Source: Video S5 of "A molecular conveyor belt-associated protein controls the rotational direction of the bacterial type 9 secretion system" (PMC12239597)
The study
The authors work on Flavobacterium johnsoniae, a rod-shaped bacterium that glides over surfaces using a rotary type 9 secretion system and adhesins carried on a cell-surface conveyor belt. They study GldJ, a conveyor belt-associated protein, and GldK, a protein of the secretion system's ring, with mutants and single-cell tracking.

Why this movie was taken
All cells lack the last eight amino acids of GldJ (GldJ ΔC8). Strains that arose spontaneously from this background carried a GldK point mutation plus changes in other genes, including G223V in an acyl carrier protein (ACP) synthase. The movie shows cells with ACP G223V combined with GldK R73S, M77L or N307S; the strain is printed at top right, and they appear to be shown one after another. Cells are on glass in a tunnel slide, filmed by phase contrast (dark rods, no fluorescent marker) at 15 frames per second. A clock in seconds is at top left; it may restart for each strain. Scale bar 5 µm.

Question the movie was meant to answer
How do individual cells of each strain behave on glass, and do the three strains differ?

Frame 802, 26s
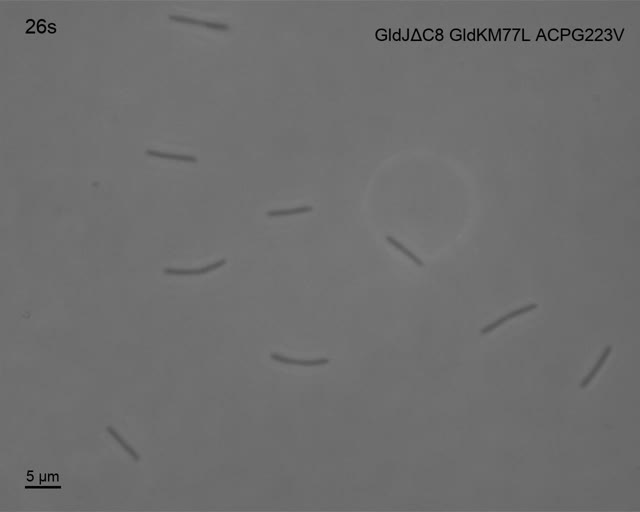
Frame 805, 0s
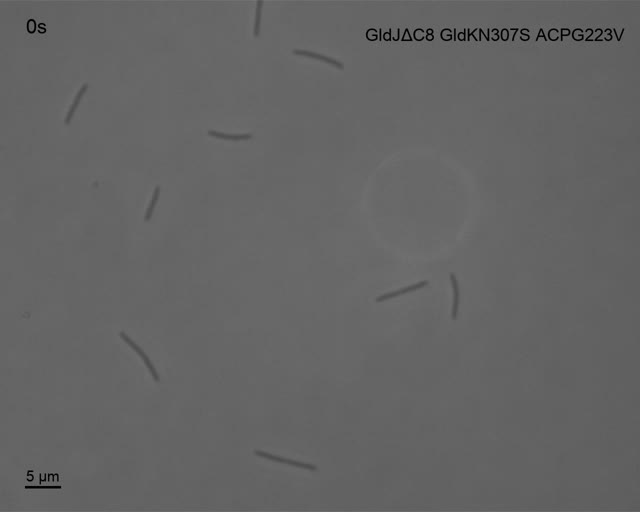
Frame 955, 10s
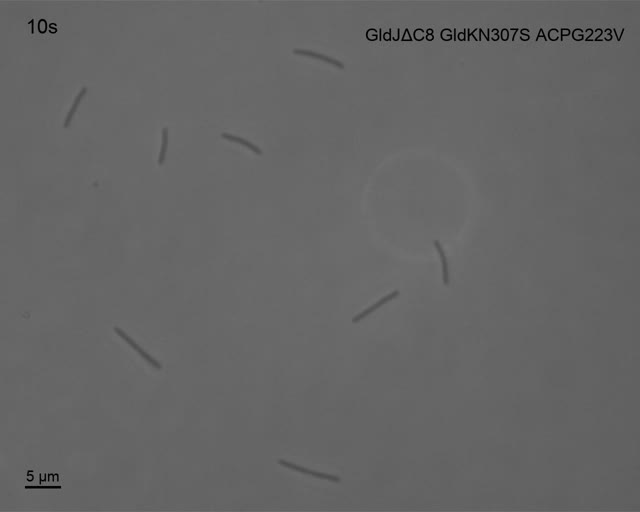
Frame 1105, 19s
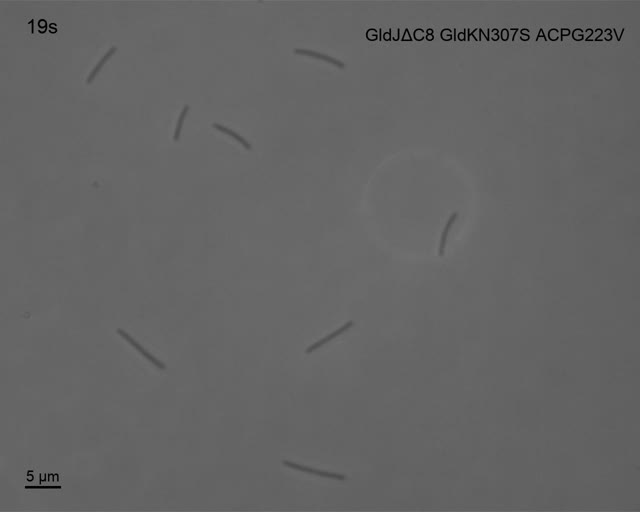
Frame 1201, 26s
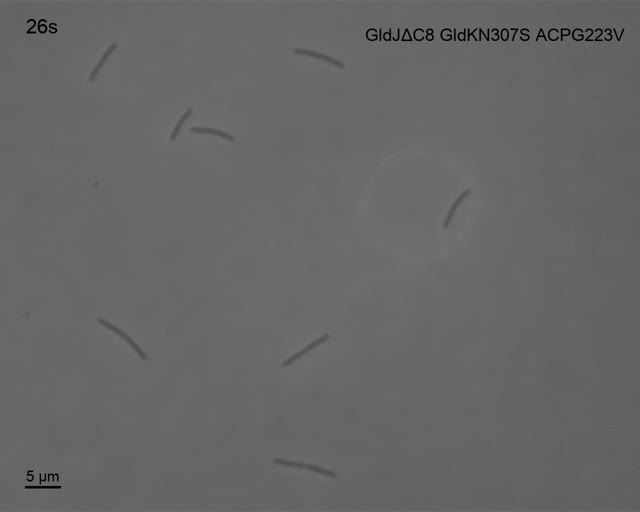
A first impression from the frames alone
The stop-and-go cell keeps its heading while stalled, so the pauses look like a gripped stall rather than loss of grip. Seen: from about 10 s this cell advances in steps. It idles from about 19 to 23 s, then resumes along the same line. In the sampled frames its axis stays within a few degrees, even during the stall. Known: a free micron-scale rod of this length near a wall should reorient thermally by roughly ten degrees or more over several seconds. Inference: the cell is probably still held along its body when it stops. The pause would then be a stopped or jammed motor or belt, or adhesins pulling against each other, rather than the grip loss the notes favour. Pauses may therefore have more than one cause, and angular noise in unlabelled movies could separate them.

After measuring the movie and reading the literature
Stalled gliding cell stays held, still creeping
One gliding bacterium that seemed to pause kept pointing the same way, as if still held along its body, but it was not jammed: it crept forward and backed up before going on; most other pauses were not this steady.

Not available in these movies: labelled adhesins during a stall, or CCCP-treated or adhesin-less cells on glass. The cause of the stall is therefore untested. What can be tested is whether one cell kept its heading, and whether it was really still.

Flavobacterium johnsoniae glides by moving adhesins along its surface on a belt. The first reader saw a GldJ ΔC8 GldK N307S ACP G223V cell stop at about 19-23 s without turning, and proposed a gripped stall.

The heading is indeed held in this one stall. Between 18.6 and 22.2 s the angle SD was 0.39°, near the floor from stuck cells and below the cell's own runs. The same tracker gives 11° per step for a cell turning on the spot. A calculated free rod should turn about 11° in a second. Simulations reached the observed steadiness only when wall drag was raised about 100-fold (probability 0.03). Loss of grip is very unlikely, and several contacts along the body are the natural inference.

The cell was not arrested. It crept forward 0.8 µm, backed up about 1 µm, then went on along the same line. Its axial steps were three to five times those of two stuck cells, and positively correlated (0.41, p = 0.008, 24 steps), although I chose that window afterwards and it includes the back-step. A rigid jam throughout does not fit. Opposed drive, a change of direction or a slipping belt could each do it. The strong difference between axial and sideways motion is not evidence alone, because a stuck cell shows the same ratio.

The effect does not generalise well. In three movies, 18 of 55 pauses (12 of 25 cells) kept heading within 5°, 8 of 55 also resumed in the same direction (6 cells, all N307S), and 2 of 55 had an SD below 1°. Four of the seven quietest pauses belong to this cell. Across 24 cells, step noise was no lower in pauses (14 of 24, p = 0.39), pauses were no looser lengthwise than stuck cells, and noise formed a continuum. Sorting pauses by angular noise is not established.

The source paper already reports back-and-forth motion with runs in these suppressors, and suggests slippage followed by movement in a new direction. Figs 2 and S3 plot speed and trajectories, not body angle. SprB adhesins that stop and go are published (PMC9870892). What remains is modest: one measured stall, with a brief back-step, after which the cell kept its heading.

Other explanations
1) Grip lost, cell free: FOR, no forward progress. AGAINST, SD 0.39° against several degrees expected, sideways steps 0.02 µm against 0.08-0.25 µm. 0.04.
2) Rigid jam of motor or belt: FOR, heading locked. AGAINST, creep and back-step larger than in two stuck cells. 0.12 as sole cause; a brief jam near 19.8-20.6 s is not excluded.
3) Opposed adhesins or motors, or one belt changing direction: FOR, creep then back-step with heading locked. AGAINST, no label to show it. 0.45.
4) Belt slipping while adhesins hold the glass: FOR, axial rms 0.16, 0.25, 0.35 µm at 0.2, 0.4, 1 s grows like free diffusion. AGAINST, persistent steps once the back-step is included. 0.3.
5) Nonspecific sticking of the body: FOR, stuck cells exist and a stuck cell shows the same axial/sideways ratio. AGAINST, larger axial motion. 0.07.
6) Tracking or compression artefact: FOR, stall noise is near the floor. AGAINST, 11° steps seen in a turning cell, pixels still changing. 0.02.

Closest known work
Nearest: PMC12239597 (source, opened): same strains, back-and-forth motion and a belt-slip idea; what is left as new is one measured stall with heading held and a short back-step. PMC9870892 (opened at passages): single SprB foci slow and stop, or stay then go, while another moves; adhesin level, not cell heading. PMC8986121 (opened at passages): nigericin makes wild-type cells 'jiggle around the same location'; drug-induced, no angle analysis seen. PMC4014417 (opened at passages): Myxococcus beads stay attached at stall; another organism. PMC13104615 (opened at passages): keyword search gave nothing on Flavobacterium pauses.

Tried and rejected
Pauses quieter than runs as a rule: step noise lower in pauses in 14 of 24 cells (p = 0.39); 1 s heading change lower in 16 of 24 (p = 0.009), weak and partly from path curvature. Two noise classes: 55 pauses run from 0.7° to 32° SD without an obvious gap. Lengthwise looseness as a general pause feature: median axial/sideways ratio in pauses is 2.0 over 24 cells, no higher than in stuck cells (0.056/0.022 µm, n = 16). Linking to SprB stops in S4: a crude spot track lost the spot for stretches, in filamentous cells of another strain. A check gave no output; checks replaced it. The S8 and part of the S7 per-cell lines in a check were cut off. Hindrance factors are my choice. Not run: axial step correlation without the back-step; CCCP, adhesin-less and labelled controls.

